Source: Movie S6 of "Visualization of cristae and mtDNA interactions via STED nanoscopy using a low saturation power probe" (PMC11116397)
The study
The authors made a photostable dye, HBmito Crimson, that labels the mitochondrial inner membrane, including its folds (cristae), and used it for super-resolution STED imaging of living cells together with a stain for mitochondrial DNA (mtDNA).

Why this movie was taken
It is part of the work on how mitochondria, their cristae and their mtDNA move and change in living cells. Magenta is HBmito Crimson (inner membrane, imaged by STED); green is SYBR Gold (mtDNA, imaged by confocal, so at lower resolution). No drug treatment is described for this movie. The cells are probably COS7, the line named for most of the imaging, but this is not stated for this movie. There is one panel, a close view of a few neighbouring mitochondria. STED images were deconvolved. A dashed white box marks the region the authors want watched. The printed clock runs from 00:00 to 01:10, apparently minutes:seconds. Scale bar 1 µm.

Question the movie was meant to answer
What happens over time to the inner membrane and the mtDNA of the neighbouring mitochondria in the boxed region?

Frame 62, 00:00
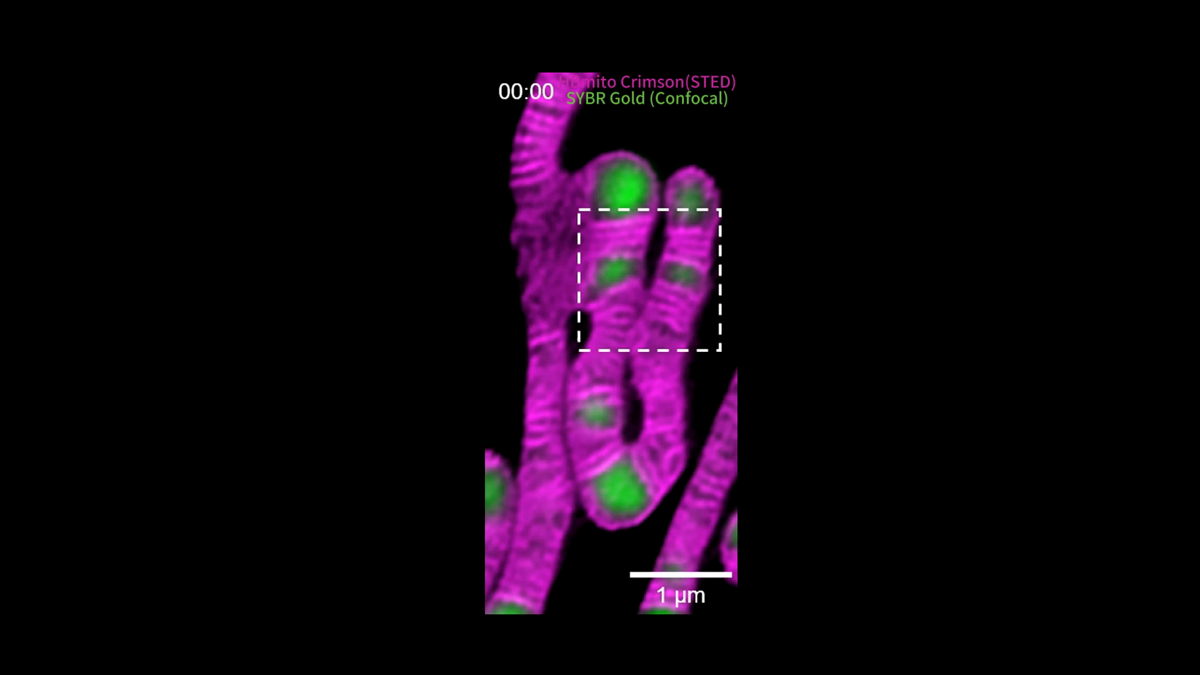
Each mitochondrion here is a tube with a smooth outer membrane, unlabelled, around an inner membrane that folds into cristae, where respiratory complexes and ATP synthase sit. The matrix holds mtDNA packed with proteins such as TFAM into nucleoids, which encode core subunits of those complexes. Mitochondria normally exchange membrane and contents by fusion, through mitofusins on the outer membrane and OPA1 on the inner, and Drp1-driven fission opposes this. The movie asks how cristae and nucleoids behave where neighbours come together.

At the start, HBmito Crimson shows cristae stacked like rungs across most tubes, the ordered state expected of well-energised mitochondria. The stacks break where SYBR Gold marks mtDNA, so nucleoids occupy crista-poor pockets of matrix, the largest at a rounded tip and at the bend below the box. Confocal blur makes each nucleoid look bigger than it is, and one spot may hold several.

In the box, two arms that appear to join at that bend lie pressed together below a narrow cleft, each carrying a nucleoid just above the contact. Their membranes could be merely touching, overlapping or already continuous; one frame cannot tell. The long neighbour has a wide, dimmer stretch with irregular cristae beside the first arm, perhaps a flattened or remodelling region.

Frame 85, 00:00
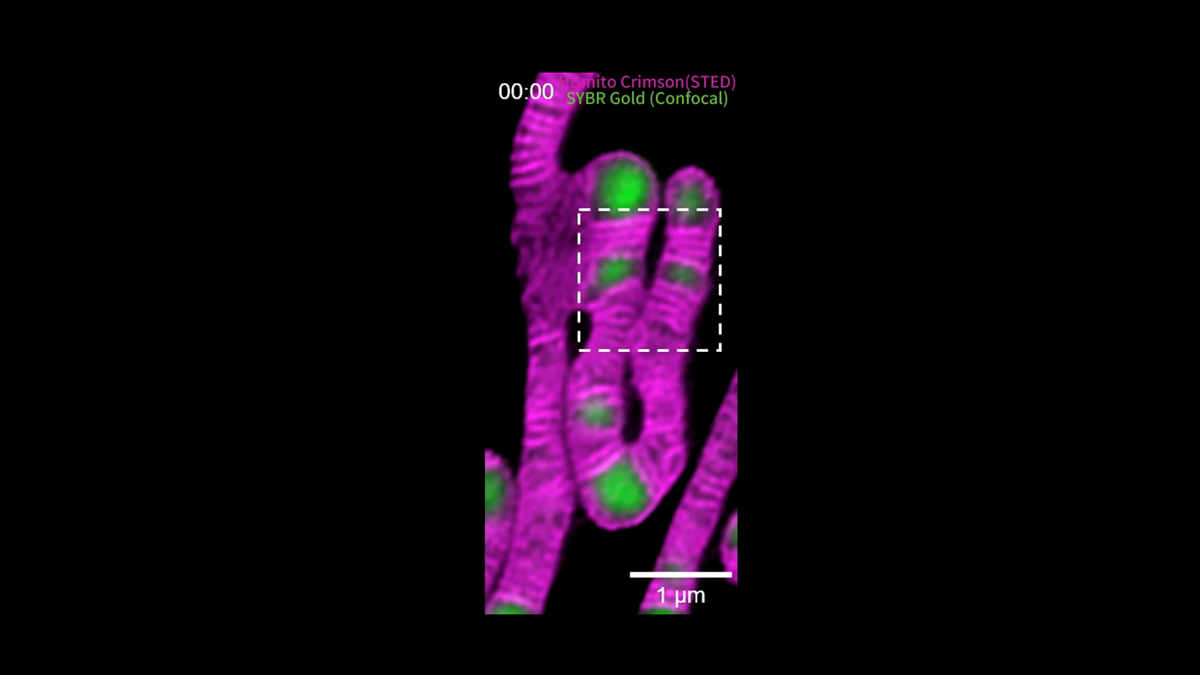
The mitochondria have not visibly changed: the clock still reads 00:00 and this is the same time point, so it says nothing yet about whether the cristae and nucleoids are stable. The two arms in the box still press together with a nucleoid just above the contact in each, and whether they are fused there remains open.

The bend below the box does show how closely cristae and mtDNA are arranged. Bright, closely spaced cristae flank the large nucleoid region on both arms, while only a thin rim of inner membrane wraps its outer side. The cristae therefore bound this mtDNA-rich pocket of matrix along the tube, and probably limit how far the nucleoid can drift. If so, later movement of mtDNA into or out of such pockets should come with rearrangement of the neighbouring cristae.

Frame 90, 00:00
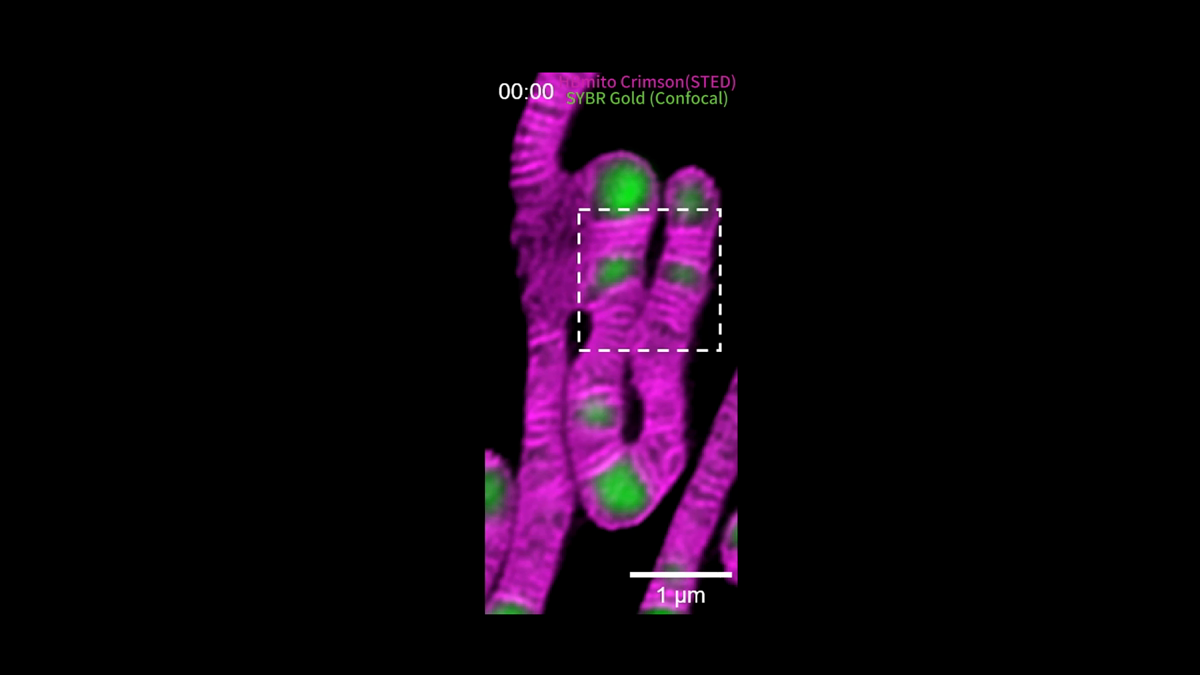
The mitochondria show no change, because the clock still reads 00:00 and this is the same time point again. Nothing can yet be said about how fast cristae or nucleoids move.

The inner membranes do offer a useful comparison for the open question in the box. Where the long neighbour runs beside the looped mitochondrion lower down, a thin unlabelled line separates their inner membranes, as expected when two organelles lie side by side with both outer membranes between them. Between the two arms in the box, that line fades below the cleft and the HBmito Crimson signal runs almost unbroken from one arm to the other. The arms are therefore either more tightly pressed together, partly overlapping in depth, or already joined. Fusion would become more convincing if cristae came to span both arms or mtDNA crossed between them; a reopening cleft would instead favour simple contact.

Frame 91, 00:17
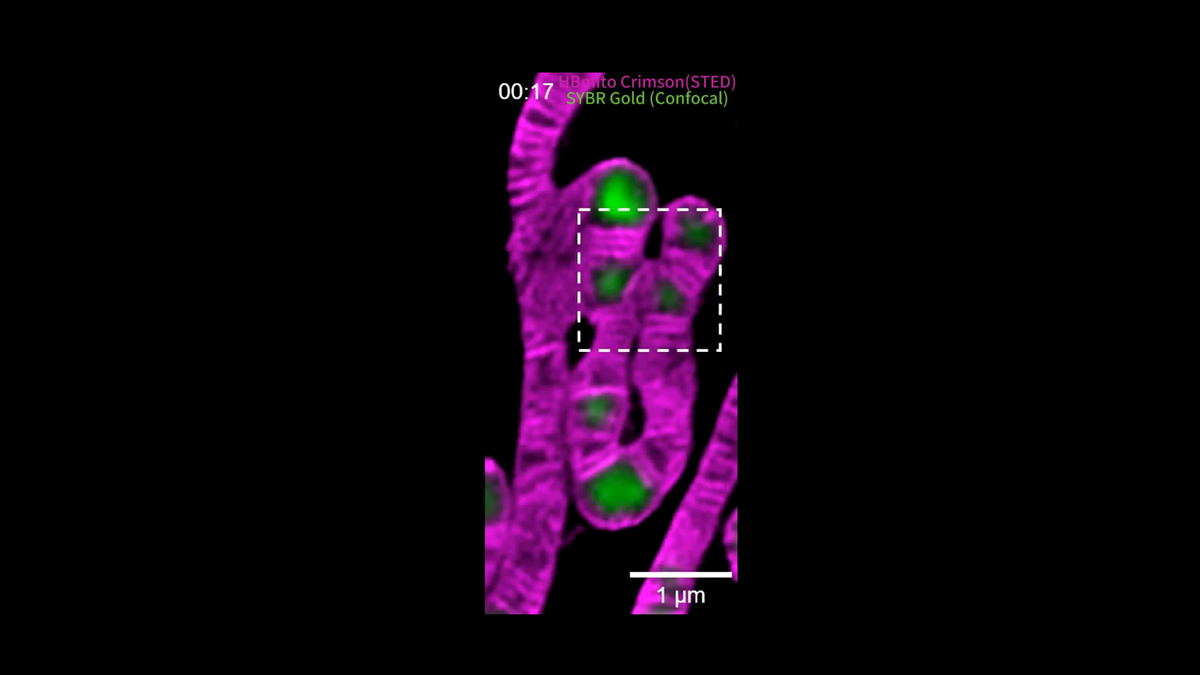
The free-ended arm in the box has drawn back and buckled toward its neighbour. In 17 seconds its tip retreated roughly 0.3 µm while the bend below stayed put. Its two nucleoids moved down with it, still separated by cristae, so the mtDNA was carried along with the arm rather than diffusing freely through the matrix. The cristae between them now lie obliquely and fan out, so the folds give way as the tube bends. Motors, actin or ER contacts could supply the force, but none is labelled.

The buckled side now presses against the other arm higher up, beside that arm's nucleoid, and shortens the cleft. An oblique line of inner membrane still separates the two mtDNA pockets, so their matrices do not appear joined there. Lower down, a thin unlabelled seam now runs between the arms where the signal had seemed nearly unbroken. The membranes are sharper across the whole field than at 00:00, so this seam may have been there all along rather than newly opened. Either way, it weakens the earlier possibility of fusion at that site and favours close contact or overlap.

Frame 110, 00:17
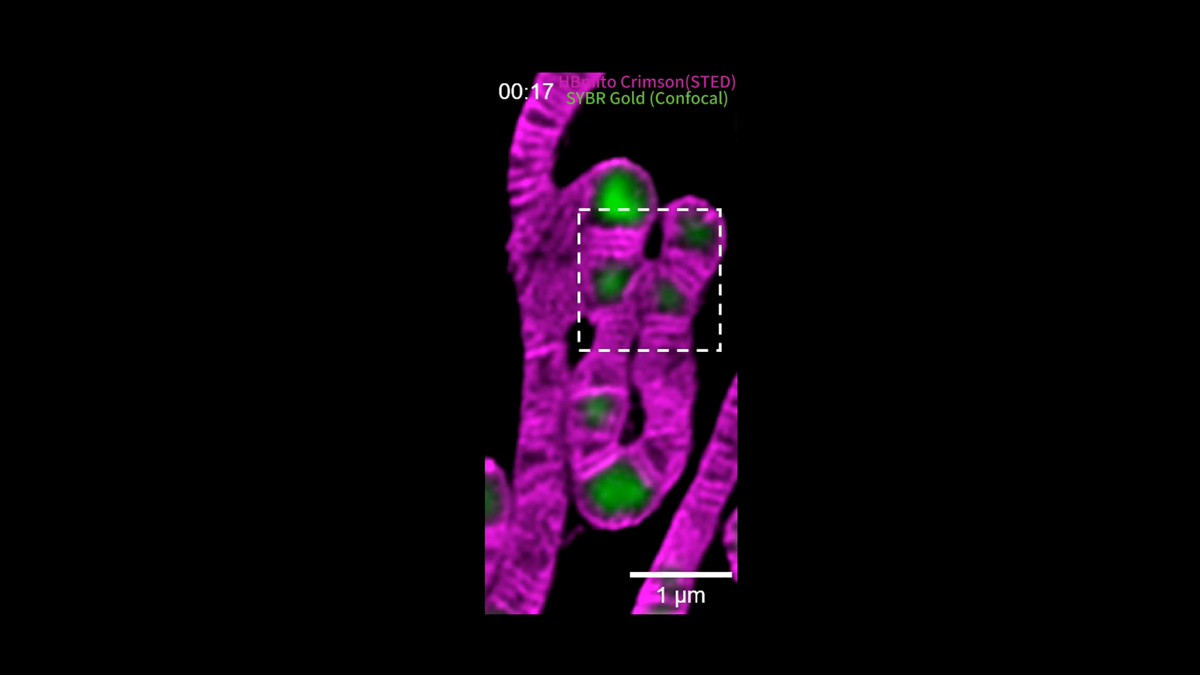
The mitochondria have not visibly changed, because the clock still reads 00:17 and this is the same time point. It cannot show whether the buckled arm is still moving, or whether its retreat took the full 17 seconds or a brief part of them.

The arms near the bend do add something about how cristae and mtDNA relate. The smaller nucleoid in the first arm lies in a pocket with a bright, nearly transverse crista above it and oblique cristae between it and the large nucleoid region at the bend, so inner membrane divides neighbouring mtDNA pockets within one tube. Dark gaps between the oblique cristae beside the bend, however, contain little or no SYBR Gold signal. Crista-poor matrix therefore does not always hold detectable mtDNA; bending of the tube may spread cristae apart too, though a nucleoid out of focus could be missed.

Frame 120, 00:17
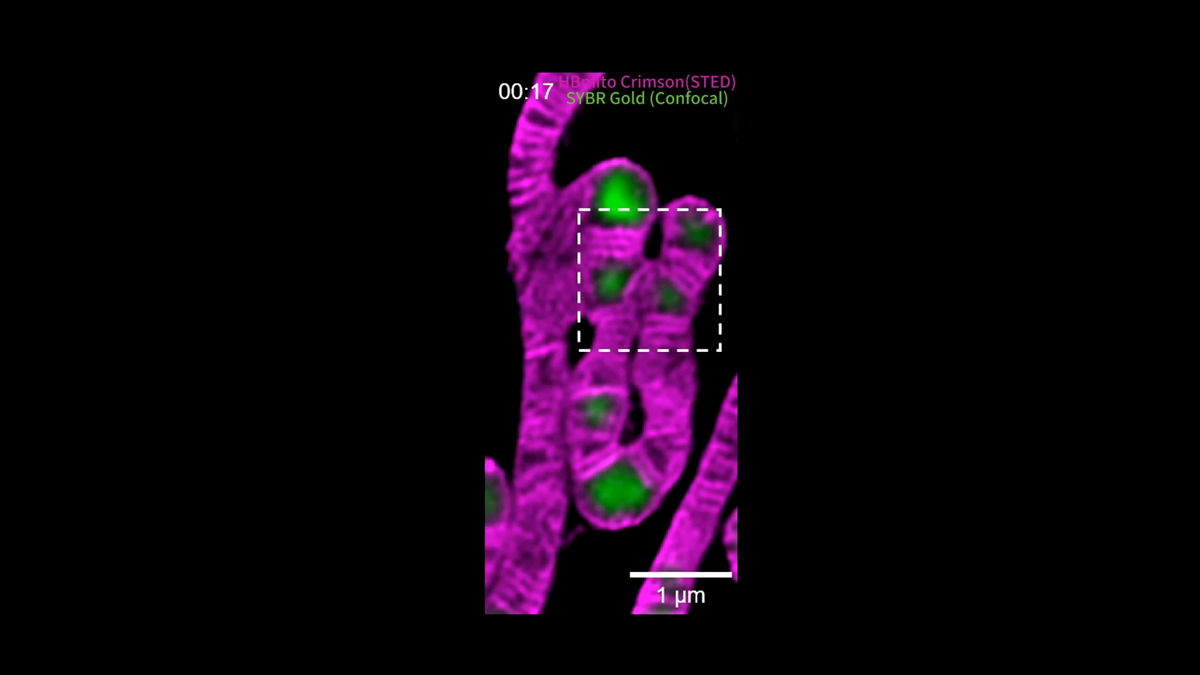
The mitochondria have not visibly changed, because the clock still reads 00:17 and this is the same time point. The buckled arm's next move, and whether its contact with the other arm lasts, remain unknown.

The contact itself calls for some caution. The oblique inner-membrane line between the two mtDNA pockets could be the closely pressed boundary membranes of two separate tubes, or a crista or septum inside a joined one. The outer membrane is unlabelled, so this line argues against free mixing of the matrices there but does not rule out outer-membrane fusion. Lower down, the dark seam between the arms is stronger evidence that they remain separate.

Just below its nucleoid in the box, the first arm is narrower than on either side. Inner membrane still runs through this neck, so the tube is continuous. It may be squeezed or stretched by its neighbours; only progressive thinning would suggest fission.

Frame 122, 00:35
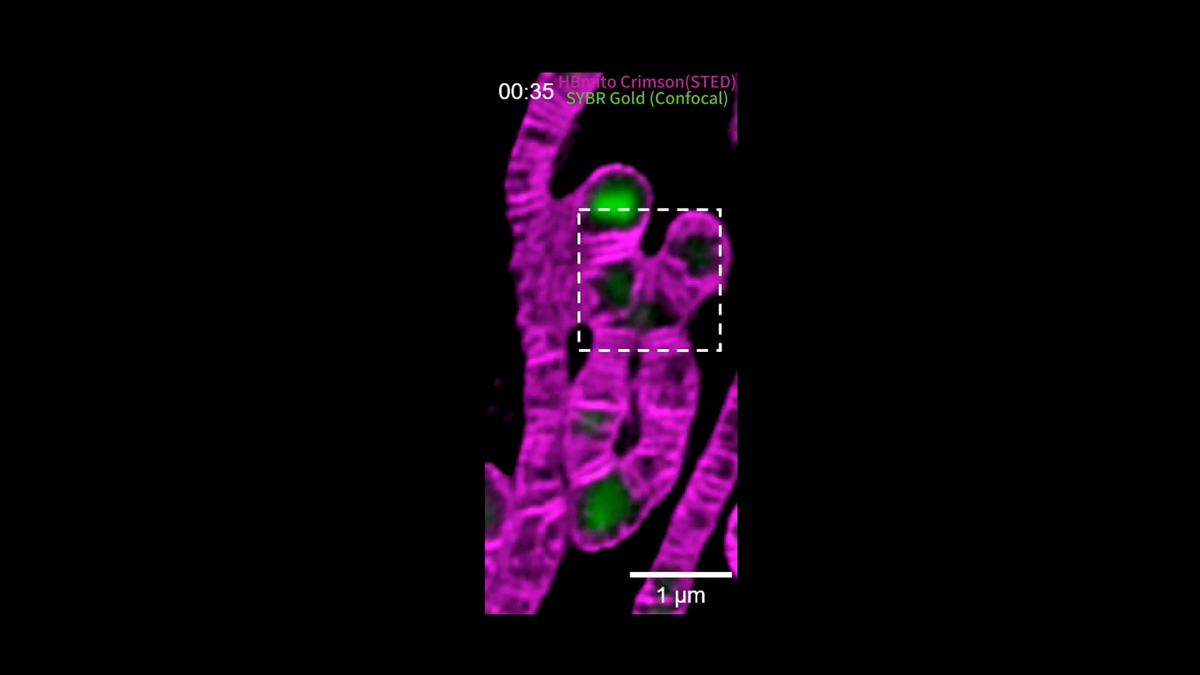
The two arms now look as if they may be joining at the contact in the box. The lower nucleoid of the buckled arm has shifted about 0.3 µm, mostly toward its neighbour, and its dim SYBR Gold signal now straddles the line between the arms. The crista-poor pocket around it widens and nearly meets the first arm's pocket, with the oblique inner membrane now short and broken. That fits inner-membrane fusion, normally driven by OPA1, opening a shared matrix, but a tube sliding over its neighbour could look similar. This strengthens fusion at this upper site, whereas the seam still visible below keeps the arms separate there.

Unlike before, this nucleoid moved relative to its own arm, as the cristae around it rearranged. The arm's outer wall has notched in beside it and the tip has splayed outward, widening the cleft, so the kink has sharpened. The bend below has also moved about 0.2 µm away from the box, taking its mtDNA with it, so the whole loop is being pulled or pushed. SYBR Gold has dimmed by roughly a third to a half in nucleoids far from the contact too, so bleaching or defocus explains it better than mtDNA loss at the contact.

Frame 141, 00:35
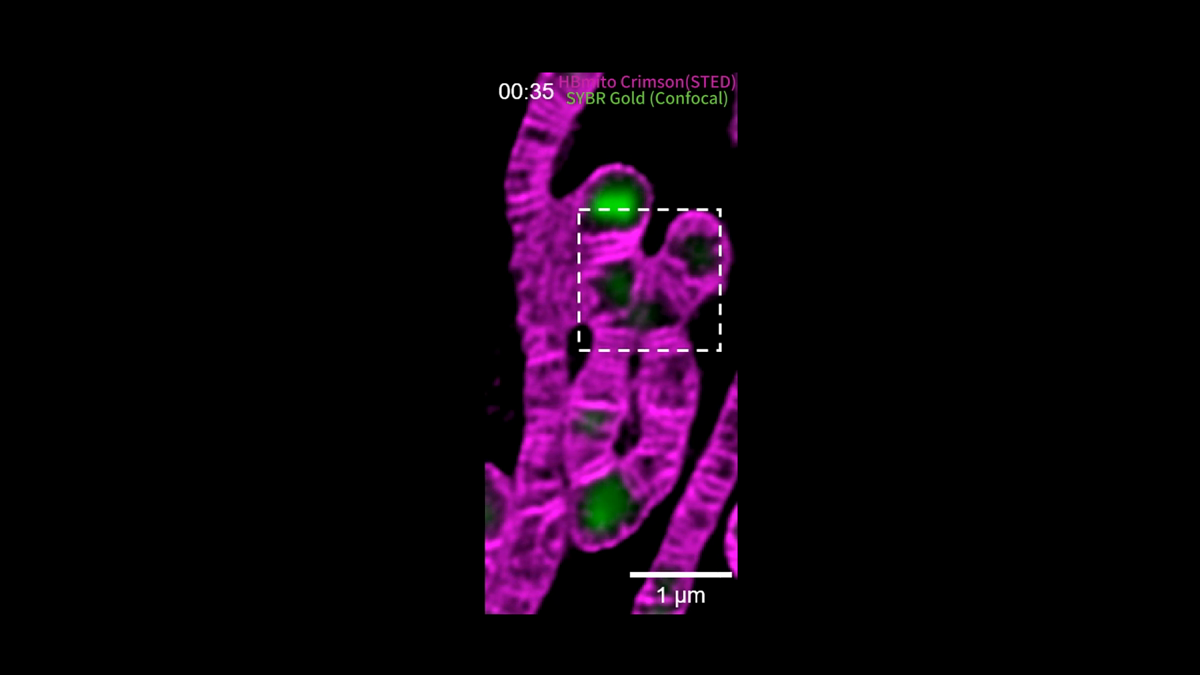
The mitochondria have not visibly changed, because the clock still reads 00:35 and this is the same time point. It cannot show whether the possible junction in the box is stable, widening or brief.

The inner membrane around that site is still informative. Just below the mtDNA pocket, transverse cristae in the two arms lie at the same level and their HBmito Crimson signal almost meets, before the unlabelled seam becomes clear farther down. If the arms have fused, the joined region is therefore short, a side-to-side bridge with the tubes still separate below. Aligned cristae in two tightly pressed tubes could look the same.

At the kink, only a thin rim of inner membrane borders the outer side of the crista-poor pocket and links the buckled arm's tip to its lower part. The arm probably remains continuous there, so the kink is not evidence of fission. Lasting mtDNA transfer, or a seam reappearing through the pocket, would help decide between fusion and overlap.

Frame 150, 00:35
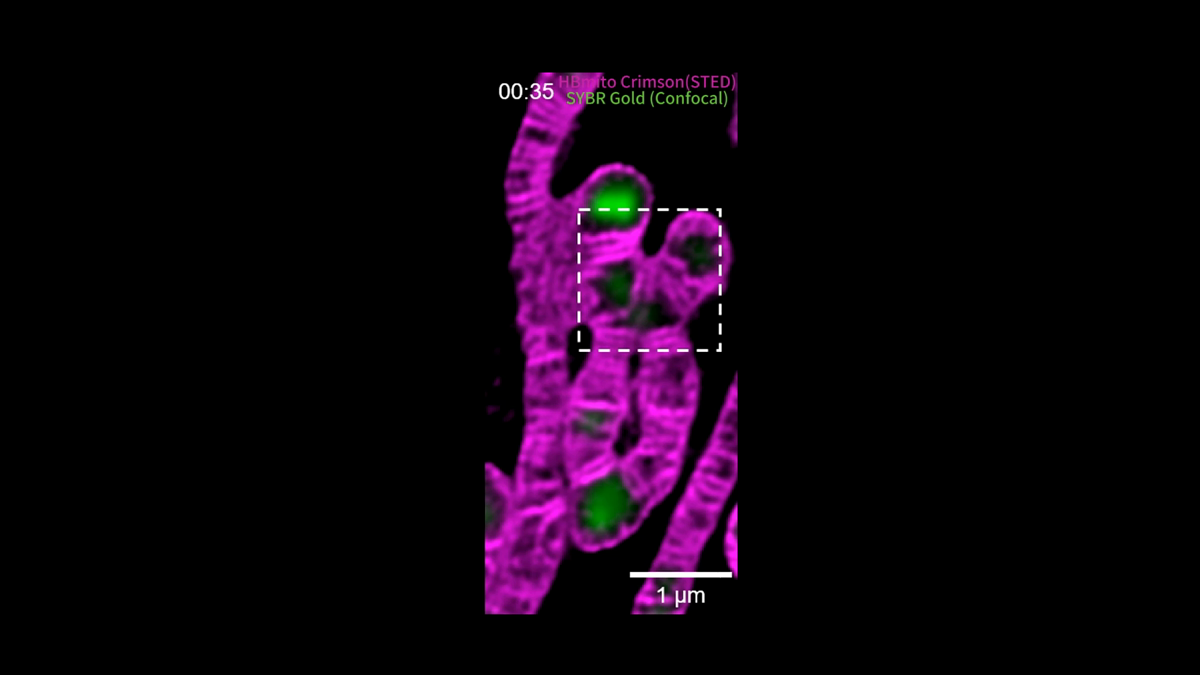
The mitochondria have not visibly changed, because the clock still reads 00:35 and this is the same time point. Whether the possible junction in the box lasts, and whether mtDNA crosses it, stays open.

The first arm may have a second partner that matters for any exchange. From beside its upper nucleoid down to its mtDNA pocket in the box, more than 1 µm, its inner membrane runs into the wide, dim stretch of the long neighbour with no clear seam. Below that pocket, a small rounded unlabelled gap separates the two tubes. Irregular cristae in the seamless stretch could mean that the tubes overlap in depth, or that they are already joined and their cristae have not realigned into regular stacks. If both contacts are true fusions, the buckled arm would connect through the first arm to the long neighbour. The cristae cannot settle this here, and no mtDNA signal bridges the first arm and the long neighbour.

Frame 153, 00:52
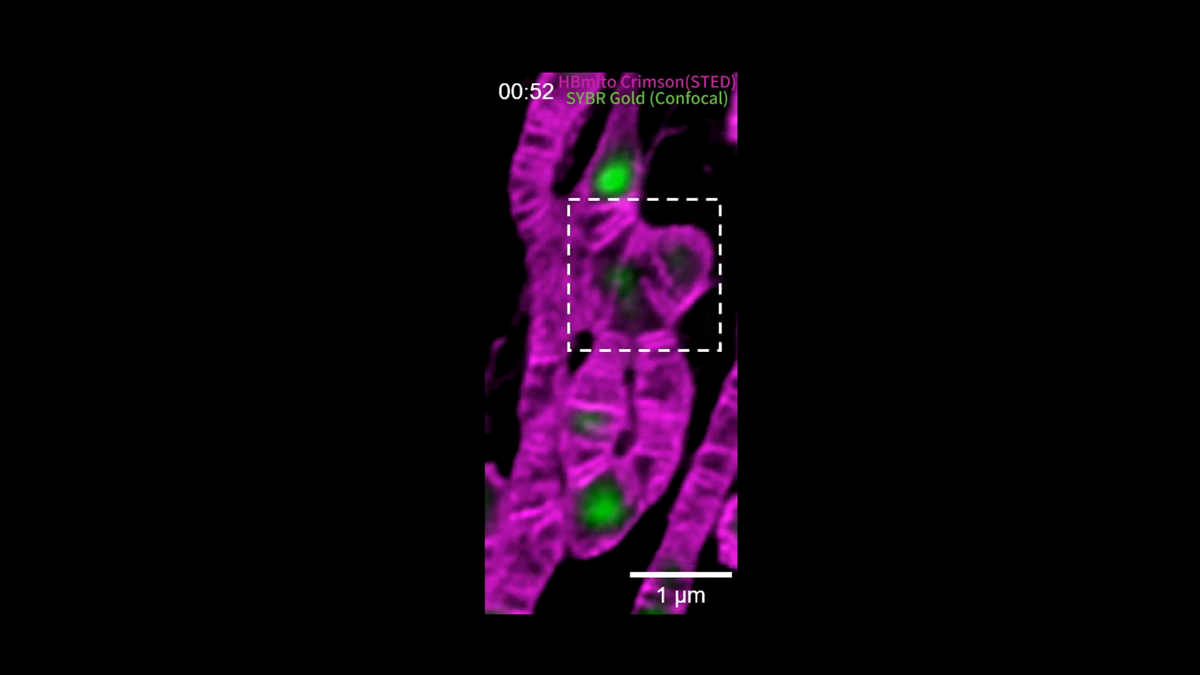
The two arms in the box now appear to share one matrix compartment. The middle of the oblique inner membrane between their mtDNA pockets is gone, leaving a crista-poor space that reaches across both arms, and the two SYBR Gold spots form nearly one streak within it. This strengthens inner-membrane fusion over overlap, although confocal blur cannot show whether the nucleoids have merged. Cristae close the pocket below, where the seam still separates the arms, so the junction remains local. The buckled arm's tip has settled against its neighbour, filling most of the cleft, while curved cristae still hold its other nucleoid apart.

The first arm's rounded end has become a tapering extension that runs at least 0.9 µm, out of the field, with a thinner, branched strand of inner-membrane signal leaving its side. Its bright nucleoid moved about 0.25 µm the same way and narrowed as the cristae behind it tilted, so mtDNA and folds were probably drawn along with the membrane. In COS-7 cells, KIF5B pulls out such tubules and nucleoids can ride in them, or wait where the tubule becomes too thin (PMC7478960). Attachment to another thin mitochondrion arriving from above is also possible.

